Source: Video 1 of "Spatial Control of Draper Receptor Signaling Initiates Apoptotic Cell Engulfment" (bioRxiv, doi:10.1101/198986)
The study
The authors express Draper, a Drosophila receptor for apoptotic cells, in cultured Drosophila S2 cells. They replace the dying cell with a silica bead coated in a lipid bilayer containing phosphatidylserine (PS), a lipid exposed on dying cells, to study how engulfment signalling starts.

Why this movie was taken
It is part of the basic description of the cell-and-bead system, filmed live.
What is shown: an S2 cell co-transfected with tagged Draper (receptor) and Lifeact (F-actin reporter), incubated with fluorescently labelled 10% PS beads about 6.4 µm across. Single panel, three colours merged. The cyan rings fit the labelled bead coating in shape and size. The paper gives no colour key and is inconsistent about the tags (legend: Draper-GFP and Lifeact-BFP; main text: Draper-mCherry and LifeAct-GFP), so which of green and magenta is Draper and which is Lifeact is unsure. Spinning disk confocal; the video legend says maximum projection of a z-stack (1 µm steps), the related figure legend says a middle section. One frame every 3 min, 0 to 18 min (printed clock). Scale bar 5 µm.

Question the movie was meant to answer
How do the cell, its receptor and its F-actin behave around a PS bead over time, and what happens to the bead?

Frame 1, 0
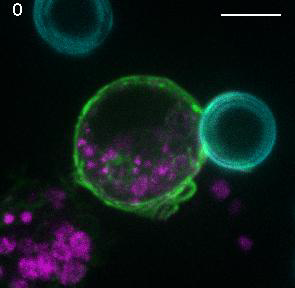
An S2 cell expressing Draper has met a bead whose lipid coat carries PS, the "eat me" lipid of dying cells. In the established pathway, Draper binds exposed PS and clusters. The Src-family kinase Src42a then phosphorylates its cytoplasmic tail, which recruits the kinase Shark (PMC8092387), and downstream signalling drives actin to push membrane around the target. The bead offers PS without a corpse's other ligands, so the cell must start engulfment from this one lipid.

The cell has probably already begun a shallow cup. The bead, about 60% of the cell's width, rests against its side. One reporter is concentrated at both edges of the contact and continues more faintly along roughly half of the bead's outline, while the far half looks like the unattached bead, with lipid label alone. The same reporter outlines the cortex and thin folds on the flank nearest the neighbouring cell. This suits Lifeact, but surface Draper would also trace membrane. The other reporter fills vesicles inside the cell, perhaps Draper in endosomes or lysosomes, with no clear build-up at the bead. The neighbouring cell is packed with similar, brighter vesicles. How long the contact has existed is unknown, so time 0 need not be first touch.

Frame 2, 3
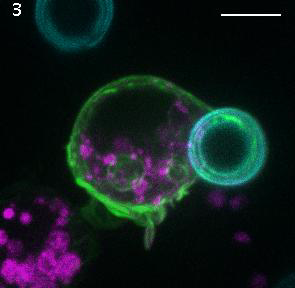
The cell has carried its shallow cup forward to the far side of the bead within three minutes. The cortical reporter, earlier on about half of the outline, now follows all of it, dimmest on the far side and with bright arcs reaching beyond the bead's middle. Solid silica cannot admit protein, so arcs that appear inside the bead outline must be cell material wrapping it above or below its widest plane. Actin polymerizing at the cup's rim probably pushes membrane forward while PS–Draper binding holds it to the bead.

The cell has stretched into a taper that meets the bead, and the bead has shifted about 1.6 µm, mostly sideways along the cell's flank. It sits only about 0.5 µm closer to the cell's centre, and the opposite cortex moved away almost as fast, so wrapping leads and net inward travel is small. Rolling could explain some of the shift.

The vesicular reporter has roughly doubled along the cell-facing side, in a small patch. If it is Draper, this would fit receptor gathering at the cup's base. The cell also remodels away from the bead, where ruffles and a finger-like protrusion replace the earlier loops. Whether the cup has closed cannot be seen.

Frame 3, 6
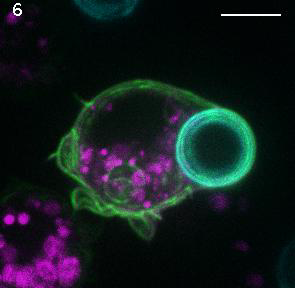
The cell has thickened its cup around the whole visible outline of the bead. The separate bright arcs of three minutes ago have become a nearly even coat of cortical reporter, about twice as bright on the far side as before, with a thin rim just outside the lipid there. The unattached bead lacks this signal, so it comes from the cell rather than the bead label. Such a close, uniform fit suggests membrane zippering over PS by successive Draper–PS bonds, with actin pushing the rim; the coat itself could be either reporter.

The bead sits about 1 µm further inward, this time without the opposite cortex moving away, so it is truly being drawn in, although it still bulges from the cell. Whether the cup has sealed is unresolved.

The vesicular reporter's patch at the cup's base has dimmed, while a thin, faint film of it now follows the rest of the outline. The early patch may therefore have been brief, with the second reporter spreading along the cup membrane at low level. Away from the bead, the cell has put out a broad fold and thin spikes at its opposite end, so cortical remodelling is cell-wide.

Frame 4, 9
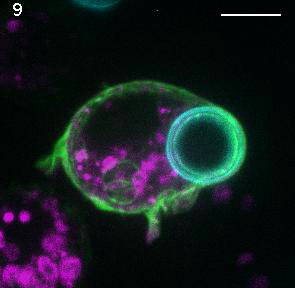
The cell is making its cup polarised, mainly by adding cortical reporter on the outer side. That side has brightened by about 40%, while the cell-facing side has dimmed only slightly, to about its level at first contact, so the outer coat is now about twice as bright. In macrophages eating large beads, F-actin disassembles at the cup's base while pseudopods advance (PMC4634337). The pattern here could reflect actin concentrated at the advancing or closing end, but it is mostly outer gain rather than basal loss. The outer side may also look brighter because it carries both the cup membrane and an overlying cell surface, so the pattern does not identify this reporter as Lifeact.

The bead has moved inward by just under 1 µm, but the opposite cortex shifted the same way, so net ingestion is smaller. The cortex nearest the ruffles joins the bead farther around, so the cell body encloses more of it. Sealing is still unproven.

The vesicular reporter has edged closer, with one bright spot touching the bead and a dim film around it. It also increasingly tints the cortex and protrusions, as a membrane receptor would. Elsewhere, the broad folds have narrowed into a stalk and a dense, branched protrusion opposite the bead.

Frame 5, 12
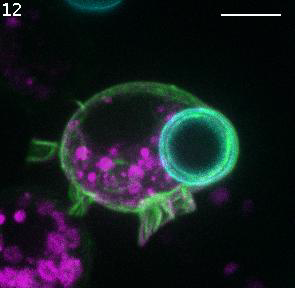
The cell keeps hold of the bead, but inward progress has slowed. The bead shifted about 0.6 µm, yet the cell's opposite edge moved the same way, leaving only a few tenths of a micrometre of net ingestion. The bead still bulges from the cell, and sealing remains unproven.

The cup stays polarised. The cortical reporter is still about 1.6 times as bright on the outer side as on the cell-facing side, where it has risen only a little, and a bright arc persists on the outer side. Actin or membrane therefore probably remains concentrated where the cup last advanced.

Several vesicles border the bead's inner face, and their reporter also forms a thin, dim shell around the bead, which has strengthened since the cup formed. The shell is far weaker than the vesicles, so it fits reporter in the cup membrane better than vesicles fusing there. The stalk on the flank near the neighbouring cell has given way to a pleated ruffle reaching the bead's edge, with both reporters in its folds; a hollow loop replaces the branched protrusion opposite. This ruffling probably reflects general cortical activity, since the folds do not cover the bead.

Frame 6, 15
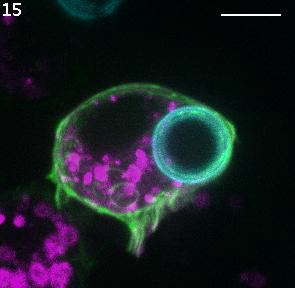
The cell has extended its surface over the bead rather than hauling it further in. The bead and the cell's opposite edge moved the same way by similar amounts, so there is no clear net inward travel. Instead, the cortex now bridges smoothly to the bead's outer side as a line partly distinct from the lipid coat, ending in a small point. The bead looks enclosed within the cell's outline; the point could be a closing cup or a small protrusion, and sealing remains unproven.

The cortical reporter is still about twice as bright on the outer side as on the cell-facing side. With a separate surface line now visible over the bead, part of this excess probably comes from two stacked cell layers there, rather than from actin loss at the base alone.

Vesicles cluster beside the bead, and the dim shell of their reporter around it persists, now with some in the outer surface line too. Inside the cell, a sharp, thin-walled ring a little over 2 µm wide lies where a ring has been present since the first frame. It may be a long-lived macropinosome or a fold seen in projection. The ruffle has narrowed to a stalk with frayed folds, and the loop opposite the bead has gone.

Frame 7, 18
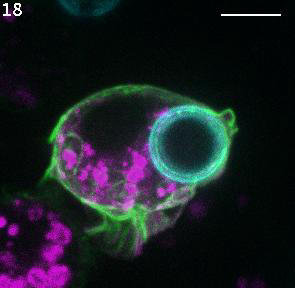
The cell keeps the bead within its outline and remodels the surface over the bead's outer side. The small point there has become a hollow loop about 1 µm wide with a frayed tip. This favours a live ruffle or fold, perhaps left from cup closure, but doesn't prove sealing. A thin cell layer continues around the bead's outer side, with both reporters in it.

The bead moved only about 0.3 µm inward while the opposite edge held nearly still, so ingestion is close to a plateau. The bead's edge is now about 1 µm from a large reporter-free region, probably the nucleus, which may limit further travel. The cortical reporter stays about 1.6 times as bright on the outer side, so this polarity has lasted since 9 min.

Vesicles touch the bead's inner face, and their reporter's dim shell is at its strongest, without matching the vesicles. The shell alone does not show phagosome maturation. This reporter has risen by about half across the cell since 3 min, in vesicles and cortex, while staying flat in the neighbouring cell. The stalk has opened into a ribbed fan, and the ring near it has broken into small, irregular outlines; another ring at the opposite end surrounds or overlaps a bright vesicle.

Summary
Draper on the S2 cell surface is thought to bind PS and signal through Src-family kinases and Shark to actin, which pushes membrane over the target. At 0 min the cortical reporter was concentrated at the contact edges and already ran faintly along about half of the bead's outline. By 3 min it reached all of the visible outline, and by 6 min it formed a nearly even coat. The bead moved about 1.7 µm nearer the cell's opposite cortex during the first 9 min, mostly between 3 and 6 min, and about 0.7 µm more by 18 min. The later phase mainly reshaped the cell surface over the bead, including a loop on its outer side at 18 min. From 9 min onward the cortical reporter stayed 1.6 to 2 times as bright on the outer side as on the cell-facing side, mainly because the outer side gained. The vesicular reporter also formed a thin, dim shell around the bead, and it rose by about half across the cell from 3 to 18 min. Ruffles and protrusions continued elsewhere throughout.

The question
The movie answers this partly. The cell wraps a PS bead within about 6 min and then takes it largely into its outline (9 to 18 min). Wrapping comes first and net inward travel follows. The bead keeps its size and its continuous lipid label. The cortex remodels both at the cup and away from it. The frames do not separately establish how Draper and F-actin behave, because their identities are uncertain: both reporters come to follow the bead and the cortex, one strongly, the other dimly while most of it stays in vesicles. In the authors' companion movie of a chimeric receptor, one reporter fills vesicles and forms bright patches at bead contacts, while the other marks cortex and ruffles. The patch at the cell-facing side at 3 min resembles this, which weakly favours Draper for the vesicular reporter. The frames also do not prove cup closure or phagosome maturation. With one cell and no PS-free or Draper-free control, they cannot show that PS and Draper caused the uptake.

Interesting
First, inward travel slows as the bead comes within about 1 µm of a large reporter-free region, probably the nucleus. Nuclear obstruction or limited spare membrane could explain this; confidence is low. A nuclear dye, smaller beads and three-dimensional tracking would test it.

Second, thin-walled rings about 2 to 3 µm wide lie inside the cell from 0 min, clear through 9 min, faint at 12 and sharp again at 15. They could be macropinosomes from the ruffles, or folds seen in projection. Confidence is high that rings recur in one place, low on identity. Fluid-phase dextran and single z-slices would distinguish these. A lasting membrane ring would slightly favour a membrane protein over Lifeact.

Third, the vesicular reporter brightens in the engulfing cell but not in its neighbour from 3 to 18 min, while the cortical reporter stays nearly constant. Display scaling is therefore unlikely to be the cause. Endocytosed Draper, tag accumulating in lysosomes (mCherry, for example, stays fluorescent there; PMC3931630) or vesicles settling into the imaged planes could explain it. The neighbour has bright vesicles but little cortical reporter, so autofluorescence is also possible. The rise is clear; its cause and any link to the bead are uncertain. Untransfected cells, single-reporter controls, swapped tags and a lysosomal marker would test this.

